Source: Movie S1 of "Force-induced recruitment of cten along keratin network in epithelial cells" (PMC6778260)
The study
The authors pull on small colonies of cultured epithelial cells with a micrometre-sized glass needle and film how tensin family proteins, which link integrins to the actin cytoskeleton at focal adhesions, behave under mechanical strain.

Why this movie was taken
It is the basic stretch experiment for cten (tensin 4), the shortest tensin. Live MDCK (dog kidney epithelial) cells express GFP-tagged cten. The needle is pressed onto a sacrificial cell in the colony and then moved away, so strain reaches the neighbouring cells through cell-cell contacts; the analysed cells are not touched by the needle. Left panel: transmitted light. Right panel: apparently the GFP-cten fluorescence of the same field (panels are not labelled); not every cell seen at left is bright at right. Spinning disk confocal, 40x objective, 37 °C. The clock is minutes:seconds, 00:00 to 09:55, about 5 s per frame. The scale bar is unlabelled, probably 20 µm as in the matching figure.

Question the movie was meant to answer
Does the distribution of cten within cells change when they are stretched, and if so, where and when?

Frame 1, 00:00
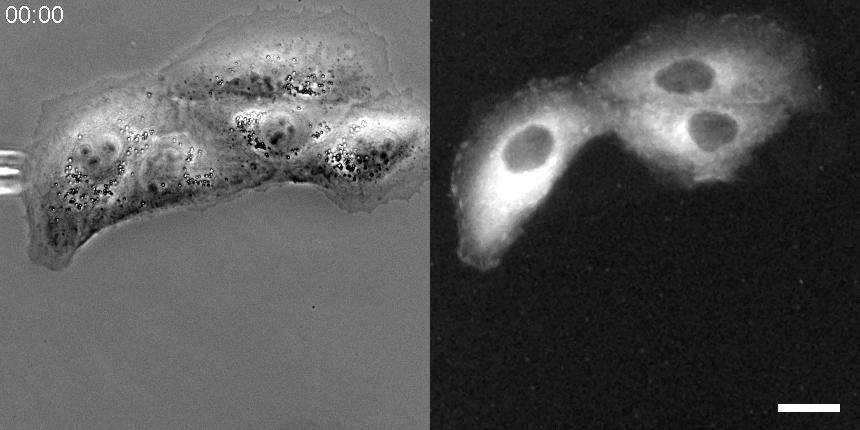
This small island of MDCK cells is held together by cell-cell junctions and gripped to the glass by focal adhesions, where integrins connect the matrix to contractile actomyosin. Tensins bind integrin tails and help couple them to actin. Cten is unusual in keeping the C-terminal SH2 and PTB domains but lacking the N-terminal actin-binding region of the longer tensins, so how it would respond to tension is not obvious. Pulling one cell should load its neighbours through their junctions, testing whether cten moves onto actin or adhesions under strain.

For now the colony appears unstretched, with the glass needle just visible beside its outer edge. Most cten is in a cytosolic pool: GFP-cten is smooth and brightest around the nuclei, probably because the cells are thickest there, and weaker within them. A small fraction already sits in faint spots and short streaks near the free margins, probably focal adhesions under the cells' own contractile tension. No cten-decorated fibres cross the cell bodies. Three cells clearly express the reporter. The dark bay between them is not empty: an unlabelled cell fills it, its smooth, concave free edge suggesting resting contractile tension. Cten in that cell, and at its contacts, therefore cannot be read.

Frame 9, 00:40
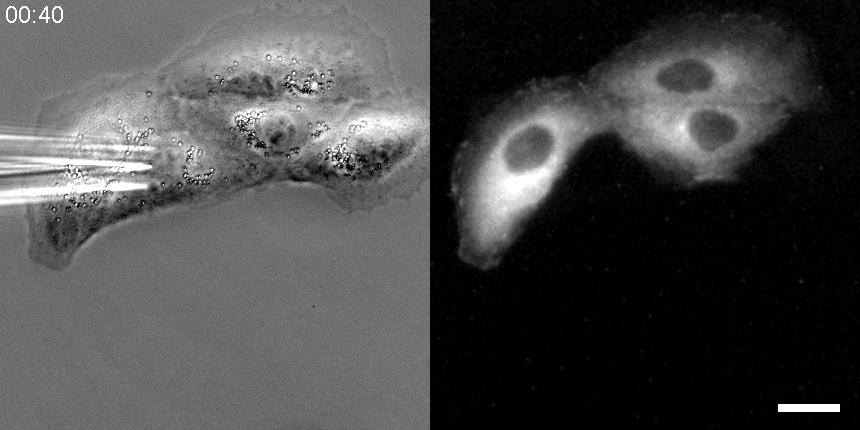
The colony is still at rest: the needle has crossed above the labelled end cell without visibly loading it. Between about 00:15 and 00:40 its tip advances to the unlabelled cell, stopping close to that cell's nucleus, yet the nuclei, the granules around them, the concave free edge and the outer margins all hold their places. A needle dragging on the cortex would shift these within a frame or two, so it is probably still above the cells or only just touching. The unlabelled cell is likely the one to be sacrificed, which would leave its GFP-cten neighbours to feel the pull through their shared junctions.

Cten keeps its resting distribution, diffuse in the cytoplasm with faint peripheral spots and no fibres. The signal fades slightly in all three labelled cells, and the cell-free background darkens too, so this is more likely bleaching or display scaling than cten loss. These frames therefore serve as an unstretched baseline.

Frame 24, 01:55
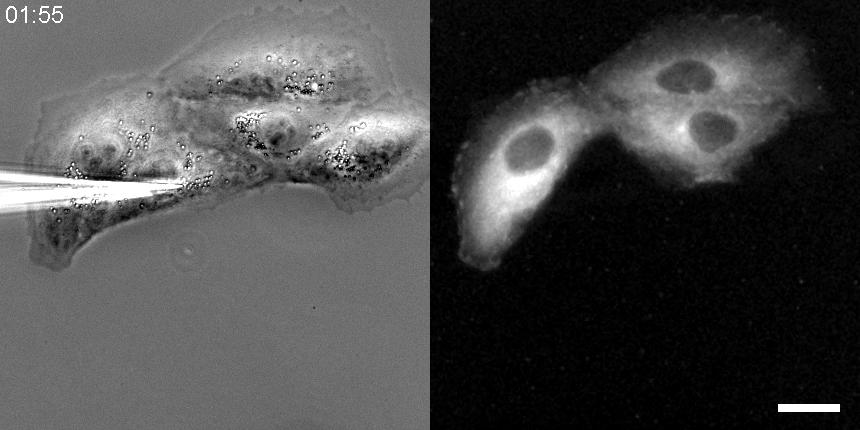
The colony is still unloaded, and cten stays in its resting, mostly cytosolic state. From about 01:05 the needle's separate blurred outlines merge into one tapering tip, so it is coming down toward the unlabelled cell, which supports the earlier guess that it had been hovering. By 01:55 the tip has moved toward the concave free edge and lies beside that cell's perinuclear granules. The granules, free edge and neighbouring nuclei keep their positions, so any contact has not yet produced visible strain; a light touch on the cortex cannot be excluded.

The labelled cells show no new fibres and no lasting gain in adhesion signal. Their peripheral cten spots soften around 01:20–01:30 and sharpen again by 01:40, but the transmitted-light granules change contrast too, so this is probably refocusing rather than cten leaving and rejoining adhesions. The small adhesion pool thus persists without applied stretch, presumably maintained by the cells' own contractility.

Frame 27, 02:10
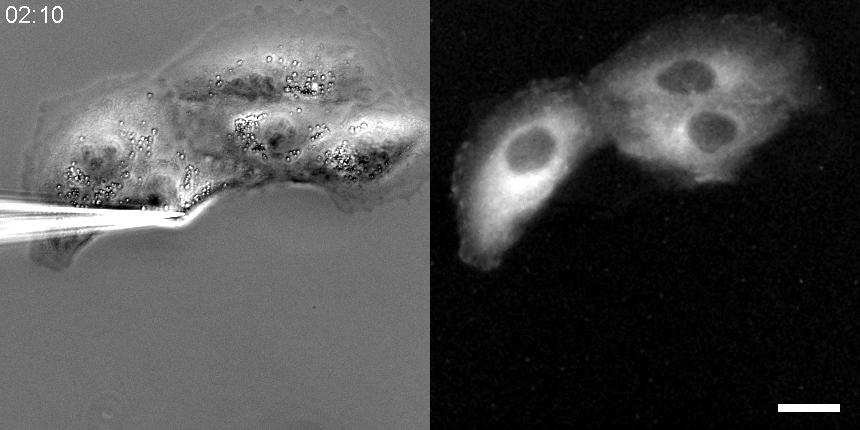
The unlabelled cell is now being strained, confirming it as the sacrificial cell, and the pull already reaches its neighbours' nearest edges. By 02:00 the needle has hooked its cortex, and the drag continues to 02:10. The free edge is drawn about 7 µm outward (if the bar is 20 µm) into a taut tent, with a bright rim where membrane and cortex are probably bunched or lifted. The granules beside the tip, and apparently this cell's nucleus, shift the same way.

The labelled cells' edges facing the sacrificial cell move with it from the first pulled frame: the end cell's by about 3 µm and the nearer paired cell's by 1–3 µm, most beside the wedge between the two cells. Cell-cell junctions are the likely link. Their nuclei shift by half a micrometre or less and their outer margins stay put, even where the needle shaft passes above the end cell. The strain therefore falls off steeply with distance, probably because focal adhesions hold the rest of each cell to the glass.

Cten remains diffuse, with faint peripheral spots and no fibres. This does not yet show that cten is insensitive to stretch, because only the nearest rims have been strained, and only for seconds.

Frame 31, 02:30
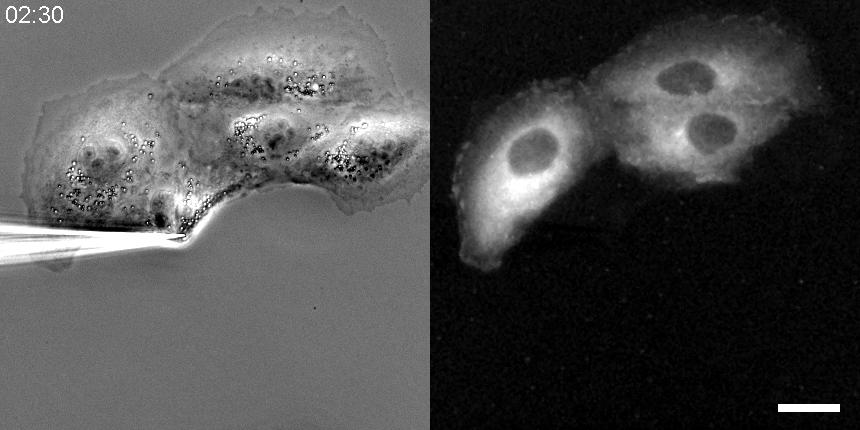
The sacrificial cell is pulled farther and its labelled neighbours follow, so strain is clearly crossing the junctions. The cortex goes with the needle roughly 7 µm farther out, about half of it in one step between 02:15 and 02:20, with slower creep afterward. Its nucleus moves almost as far, while granules a little deeper lag and line up beside the taut free edge. The far part of the free edge holds its place.

The end cell's pulled edge advances another 3–4 µm and the nearer paired cell's edge up to 3 µm, about half the needle's step or less. Their nuclei move less than 1 µm, and their outer margins do not move. Each neighbour is therefore being lengthened between a yielding junction and an anchored rear, as expected if focal adhesions resist a pull that enters through cell-cell contacts.

Cten remains mostly cytosolic with no clear fibres; slightly crisper peripheral spots at 02:30 coincide with sharper granules, so refocusing is likelier than recruitment. Several micrometres of edge displacement within half a minute have thus not visibly moved cten. Either the strain is still too low, or cten responds more slowly.

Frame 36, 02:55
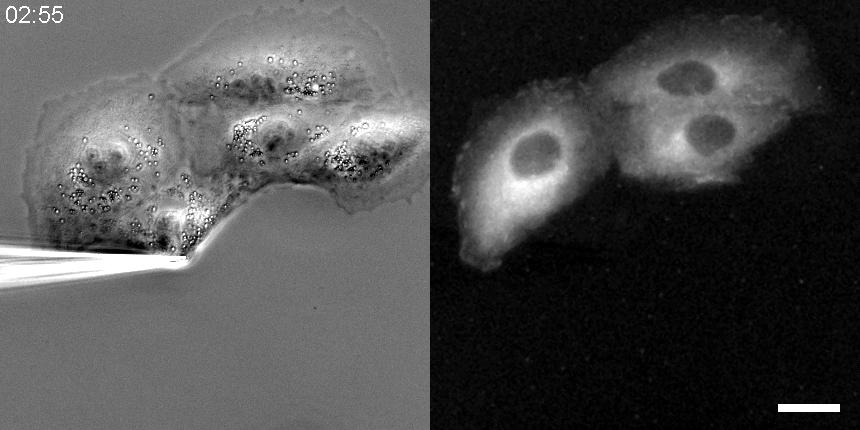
The strain now reaches deeper into the labelled neighbours, as far as their nuclei, though cten has not clearly moved in response. The sacrificial cell is drawn about another 7 µm outward, with larger steps near 02:40 and 02:55. Its nucleus and nearby granules follow, and its free edge straightens toward the needle while the far end holds.

The end cell's pulled edge advances another 5–7 µm, almost as far as the needle, and the nearer paired cell's edge 1–3 µm. The end cell's nucleus shifts 1–2 µm the same way and the paired cell's by about half a micrometre. Outer margins stay put, even the end cell's tip beneath the needle shaft, so the shaft is not dragging it. The likely explanation is that the pull passes through cell-cell junctions into the neighbours' cytoskeleton and is resisted by focal adhesions at their margins.

GFP-cten remains mostly cytosolic, with faint marginal spots and no distinct fibres. The bright zone around the end cell's nucleus dims a little as the cell widens, while that cell's total signal holds steady, so the cytosolic pool is probably just spreading into a thinner cell.

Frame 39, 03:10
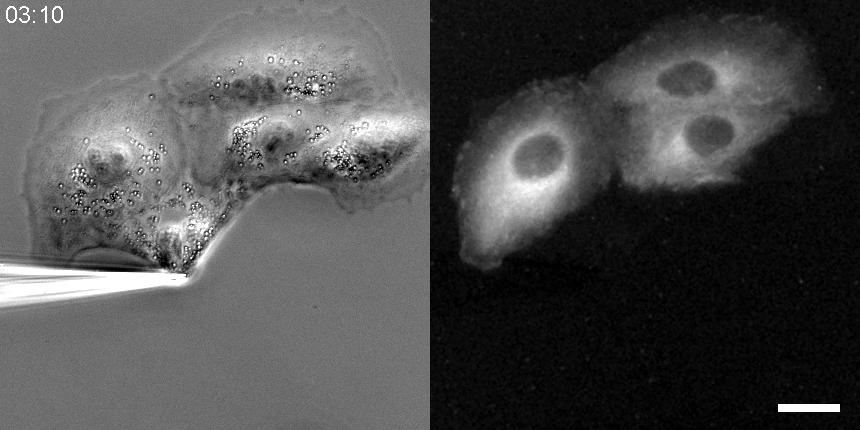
The sacrificial cell is pulled roughly another 6 µm outward, most of it by 03:05, after which the needle and cell nearly hold still. The cell's nucleus and surrounding granules follow, and its free edge is now almost straight from the needle toward its anchored far end. On the other side, a smooth, concave margin emerges from beneath the shaft, spanning from the needle to the end cell's tip. Labelled cytoplasm reaches this margin near the tip, so part of it belongs to the end cell itself. Its shape suggests a tensed cortex suspended between the pulled point and adhesions that are still holding.

The neighbours' pulled edges advance again, by 2–4 µm in the end cell and 1–3 µm in the nearer paired cell. The end cell's nucleus follows by about a micrometre and the paired cell's by about half that, while outer margins stay put. Both cells are thus being stretched between their junctions and their anchored rears.

Cten remains largely cytosolic. The nearer paired cell's pulled margin looks more finely toothed, with a few very short streaks, but these are too faint to call recruitment, and far-margin spots show no gain.

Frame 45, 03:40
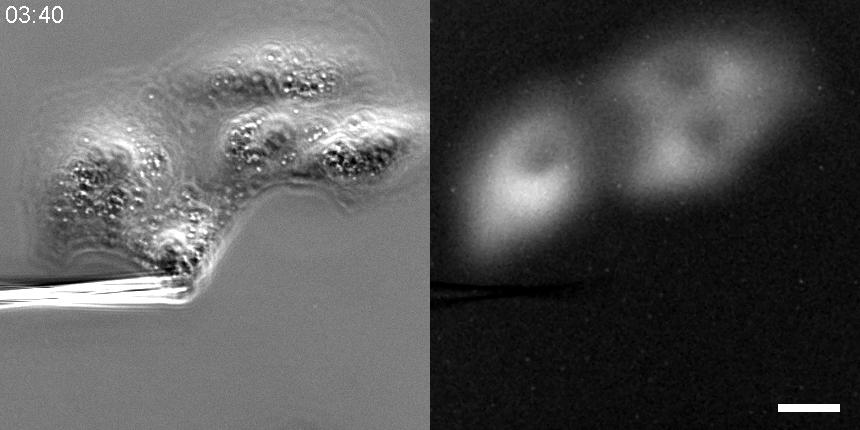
The sacrificial cell is drawn slowly outward by about another 3 µm between 03:15 and 03:25, so the pause at 03:05–03:10 was brief. Its taut free edge stays continuous with the needle, and the concave margin reaching toward the end cell persists, so the cortex and the adhesions anchoring it are still bearing the load. The neighbours' pulled edges follow by 2–3 µm by 03:30, nearly as far as the needle, while their nuclei move only about half a micrometre and their outer margins stay put. Most of the extra strain is therefore taken up between the neighbours' junctions and their anchored interiors, rather than inside the sacrificial cell.

Cten is readable only to 03:30. Until then it remains mainly cytosolic around unlabelled nuclei, without clear fibres. Short streaks at the nearer paired cell's margin facing the bay look slightly more distinct, possibly early enrichment where load enters, but their contrast has barely risen. The later loss of spots and spread of signal is defocus, which also blurs the granules, so it is not evidence that cten has left adhesions. Whether cten responds to this stretch cannot be judged until focus returns.

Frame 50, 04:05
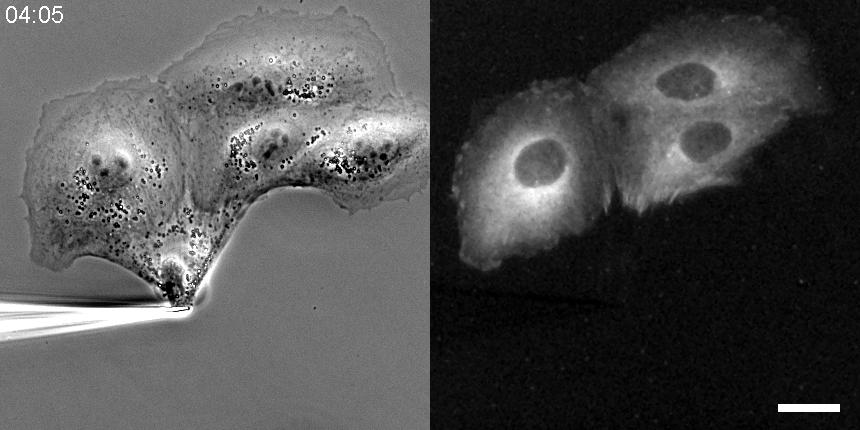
Cten now appears to be gathering locally in the strained neighbours. When focus returns at 03:50, GFP-cten marks short streaks along the nearer paired cell's margin facing the sacrificial cell, and at the adjoining edge of the end cell. The granules show that this focal plane differs from the earlier one, so crispness at 03:50 cannot be compared directly with 03:30. Within the steady focus that follows, the streaks flanking the wedge between the two cells lengthen slightly by 04:05 and point roughly toward the needle, and very faint lines begin to run from the wedge along the contact. This change is modest but probably real.

The sacrificial cell is pulled about 4–5 µm more between 03:50 and 04:05, mostly after 03:55. The neighbours' pulled edges advance about 2 µm, while their outer margins and nuclei barely move. Beside the needle tip a small, rounded, translucent bulge sits on the taut edge, probably a bleb where membrane has come away from the overloaded cortex.

Cten on the far margins remains in small spots, so the response seems confined to where load enters. The streaks could be tensed adhesions or the ends of stretched cytoskeletal fibres; without another marker, these cannot be separated. Most cten remains cytosolic.

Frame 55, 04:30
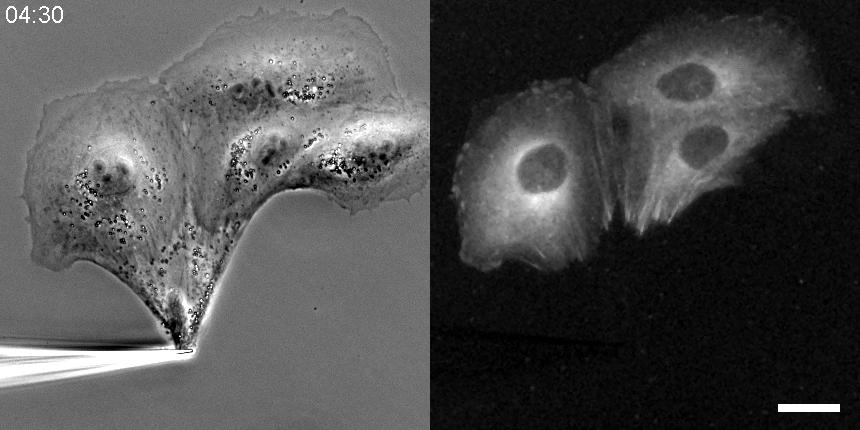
Cten is now moving onto fibres in the strained neighbours, the clearest response so far. In the nearer paired cell, the short streaks lengthen from about 04:15 into GFP-cten lines that by 04:30 run from the pulled margin toward the nucleus, pointing at the needle. The faint parallel lines along the contact with the end cell sharpen, and shorter ones appear at its own strained margin. Meanwhile the needle moves about another 14 µm, fastest between 04:20 and 04:25, when the small bulge beside it disappears. Both nuclei nearest the pull follow by about 2 µm.

The streaks' outer ends travel 6–9 µm with the yielding margin, and the lines extend well into the cell body. Both features favour stretched cytoskeletal fibres ending at cell-cell junctions over adhesions fixed to the glass. These could be actin bundles, or keratin filaments anchored at desmosomes. Cten lacks the longer tensins' actin-binding region, and reviews report that it accumulates on tension-bearing keratin fibres in stretched epithelial cells (PMC12383349, PMC10305691), so keratin is the stronger candidate, although nothing here labels it. The speed suggests recruitment from the cytosolic pool, not new synthesis. Far-margin spots show no comparable gain, so the response remains localized.

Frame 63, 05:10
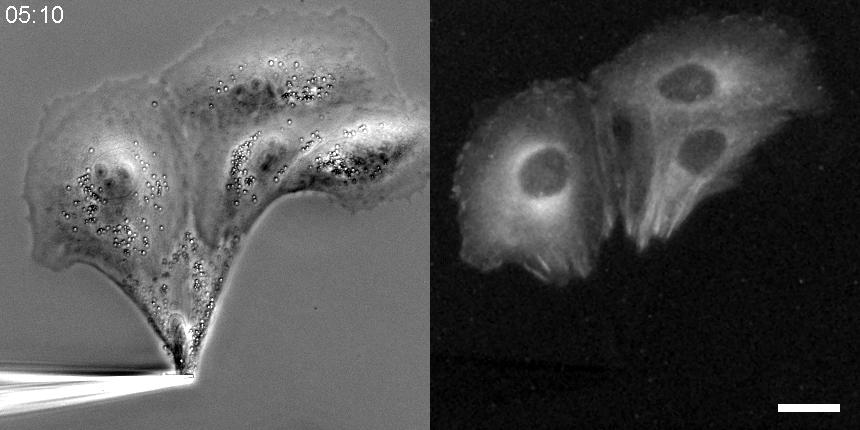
Cten's association with fibres spreads clearly into the end cell as strain rises. In the nearer paired cell, separate GFP-cten streaks have become longer, more continuous lines running from the pulled margin past the flank of the nucleus, although their contrast has not clearly increased. From about 04:45 the end cell develops several needle-pointing streaks at its own pulled margin, where only short, faint ones were present before. The granules now look much as they did before the defocus, when no such lines were present, so the fibres are not just a product of the focal plane.

The needle moves about 8 µm farther, mostly in small steps plus a larger one after 05:05. The fibres' outer ends advance 5–6 µm with the margin, while both nearest nuclei follow by 1–2 µm. The sacrificial cell itself hardly lengthens, so most of this strain falls on the neighbours. Fibres that stretch between a yielding junction and a lagging cell interior further favour load-bearing cytoskeletal cables, keratin or actin, over fixed adhesions.

Far-margin spots show no gain, and most cten is still cytosolic. Bunching of already-labelled fibres could add brightness, but the new lines more likely reflect cytosolic cten binding.

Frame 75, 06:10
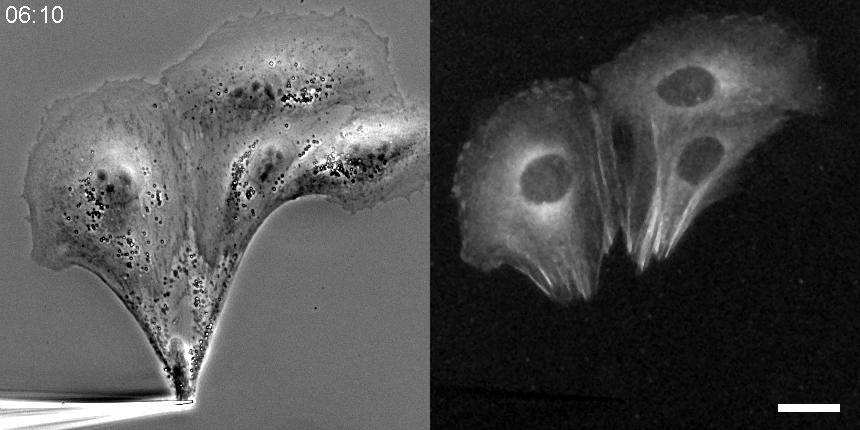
Cten continues to load onto the strained fibres, which now form long, needle-pointing bundles in both pulled neighbours. In the end cell, GFP-cten lines beside the contact run past its nucleus, while in the nearer paired cell the separate lines have become bright, almost straight cables. A focus shift by 05:30 explains much of the early crispness, but between 05:30 and 06:10, at steady focus, the fibres' contrast still rises by roughly a fifth, so accumulation is probably real.

The needle moves about another 8 µm in small steps with pauses. The fibres' outer ends advance 6–8 µm, the two nearest nuclei only 2–3 µm and the far paired nucleus about 1 µm, while the sacrificial cell barely lengthens. The fibres thus span the strained part of each neighbour, as expected of cables carrying load from the junctions inward, whether keratin anchored at desmosomes or actin.

Cytoplasmic signal around the end cell's nucleus has dimmed further. It has been dimming since the cell began to widen, before any fibres formed, and the cell's total signal has hardly changed, so spreading of the cytosol probably explains most of this, with binding to fibres adding a part that cannot be separated here. Far-margin spots still show no clear gain beyond refocusing.

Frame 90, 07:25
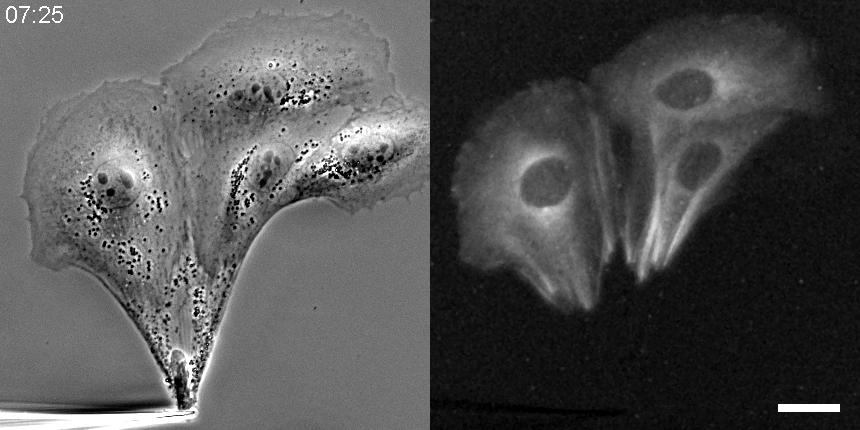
The strained neighbours keep their cten-loaded fibres as the pull slows to a creep. The needle moves only about 3 µm farther, at a falling rate, roughly half of it by 06:35. The fibres' outer ends follow by 3–4 µm and the nearer paired cell's nucleus by 1–2 µm, while the end cell's nucleus shifts about 1 µm and far margins stay anchored. The sacrificial cell keeps its length, so this small extra strain goes into the neighbours.

Between 06:35 and 07:10, the GFP-cten lines persist in the same places and orientations with almost constant contrast. Cten recruitment has probably approached a plateau at this strain, with binding balanced by release or the fibres' available sites largely filled; this movie cannot separate these. The still-taut free edges suggest that tension remains and may be what retains cten, a test that needs the cell to be released.

At 07:25, the broader, softer bundles and fainter marginal spots reflect a focus shift toward the nuclei, rather than fibre fusion or cten leaving adhesions.

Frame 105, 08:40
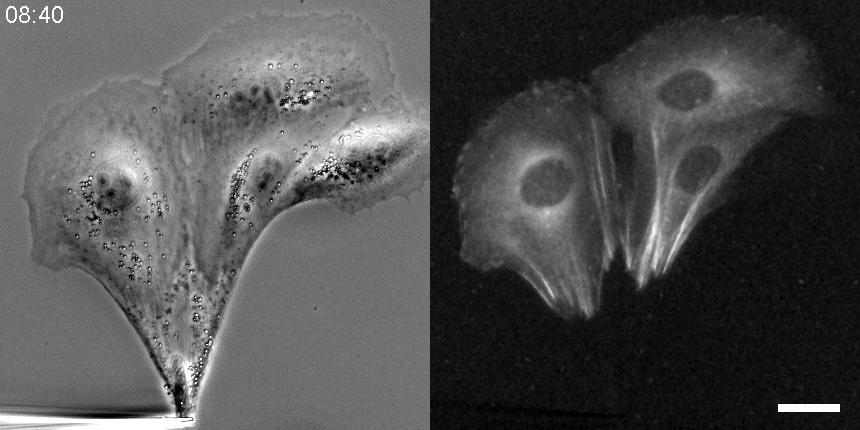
The strained neighbours keep cten on the same fibres while the stretch is almost held, so the bound state now looks stable over minutes. As focus returns by 07:40, the broad bundles resolve again into the separate GFP-cten lines seen earlier, confirming that their softening at 07:25 was optical. No clear new fibres form and none disappear through 08:40. Small brightness differences follow focus, as the changing granule contrast shows, so a plateau still fits best.

The needle and sacrificial cell creep outward by 2–3 µm, and the fibres' outer ends advance about 2 µm, spread evenly over the interval. The neighbours' nuclei move a micrometre or less and far margins hold. The lines stay straight and both free edges taut, so adhesions and junctions are probably still bearing load. Individual cten molecules may nevertheless exchange rapidly on the fibres, which this movie cannot show.

Far-margin spots reappear with focus but show no clear gain, so enrichment remains on the loaded side.

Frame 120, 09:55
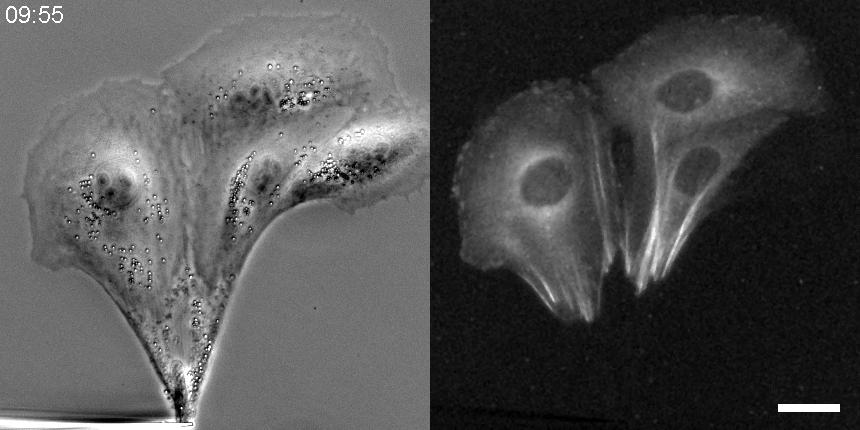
The neighbours keep cten bound to their strained fibres to the end of the recording, nearly five and a half minutes after clear fibres appeared. The needle and sacrificial cell creep only 1–2 µm farther. The fibres' outer ends follow by a similar amount while the neighbours' nuclei and far margins hold, so this small extra strain is again taken up along the fibres. The same GFP-cten lines return after a focus drift around 09:05–09:20, with no clear new fibres or lasting brightening, consistent with a plateau.

For the question asked, cten does redistribute: within minutes of load reaching the neighbours, part of the cytosolic pool gathers on needle-aligned fibres on the pulled side, while far-margin adhesion spots show no clear gain. Nothing in this movie labels those fibres. Their course from junctions deep into the cell fits keratin cables as well as actin bundles, and companion movies of other stretched cells show cten lines following keratin 18 cables while inner cten lines mostly miss the F-tractin-labelled actin bundles. Strain therefore probably creates or exposes binding sites on keratin, directly or through a partner protein. Without release, this movie cannot show whether continued tension is needed to retain cten.

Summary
The MDCK colony behaves as a mechanically linked sheet: junctions between cells carry the pull, while focal adhesions probably anchor the far margins. At rest, GFP-cten was mostly cytosolic, with faint peripheral spots and no fibres across the cell bodies. The needle hooked the unlabelled sacrificial cell by 02:00, and the labelled neighbours' nearest edges moved with it at once, by 1–3 µm at 02:10; the end cell's nucleus followed clearly by 02:55. Cten stayed mainly cytosolic until about 03:30, when defocus hid it. Short streaks marked the pulled side by 03:50–04:05. Cten lines reached into the nearer paired cell by 04:30 and marked the end cell's pulled margin by 05:10. Both cells carried long, needle-pointing bundles by 06:10. After about 06:35 the stretch only crept, and the same lines persisted to 09:55. Probably, strained cytoskeletal cables, most likely keratin, gained binding sites that captured cytosolic cten, directly or through a partner.

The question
Yes: cten redistributes when the cells are stretched. The movie answers this clearly for this colony, but only partly explains it. Cten gathers on fibres on the pulled side of the two loaded neighbours, while far-margin spots show no clear gain (compare 00:00 and 02:30 with 06:10 and 09:55). The neighbours' edges were under strain for about two minutes before clear fibres appeared at 04:30; the pattern approaches a plateau after about 06:35. Exact onset is uncertain because of defocus around 03:40 and a different focal plane afterward. Strain and time rose together, so a strain threshold cannot be separated from a delay. The fibres are unlabelled here. In companion movies, cten lines follow keratin 18 cables, the inner ones mostly miss F-tractin-labelled actin bundles, and tensin 1 stays in adhesion spots during stretch; reviews also report cten on tension-bearing keratin (PMC12383349, PMC10305691). Whether retention needs tension cannot be told from this movie.

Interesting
First, the nearer paired cell's nucleus is reshaped: its long axis lies across the pull at 00:00 and obliquely along its fibres by 06:10, and stays so. The nucleoli inside turn only about 15–25°, so this is mostly elongation along the fibres with a little rotation. The fibres may transmit force to the nucleus, or simply squeeze it. The shape change is fairly certain, the mechanism is not. Disrupting LINC complexes with dominant-negative KASH, or removing keratin, would test it.

Second, the far paired cell expresses cten but forms no comparable fibres, and its nucleus moves about 4 µm against roughly 12 µm in the loaded cells. Local strain may set recruitment, though its existing filaments could differ. The contrast is clear, the cause moderately supported. Mapping strain with beads alongside keratin and actin markers, then pulling from that cell's side, would test it.

Third, the needle carries the sacrificial cell's tip roughly 60 µm between 02:30 and 09:55 without visible rupture, yet that cell lengthens by only about 11 µm toward the end cell and 20–30 µm toward the nearer paired cell. The labelled neighbours take up most of the remaining stretch. Its junctions evidently hold, and they may reinforce under load. I am confident of the integrity, but reinforcement is a guess. Imaging E-cadherin, vinculin and desmoplakin during the pull, with and without α-catenin or desmoplakin, would test it.

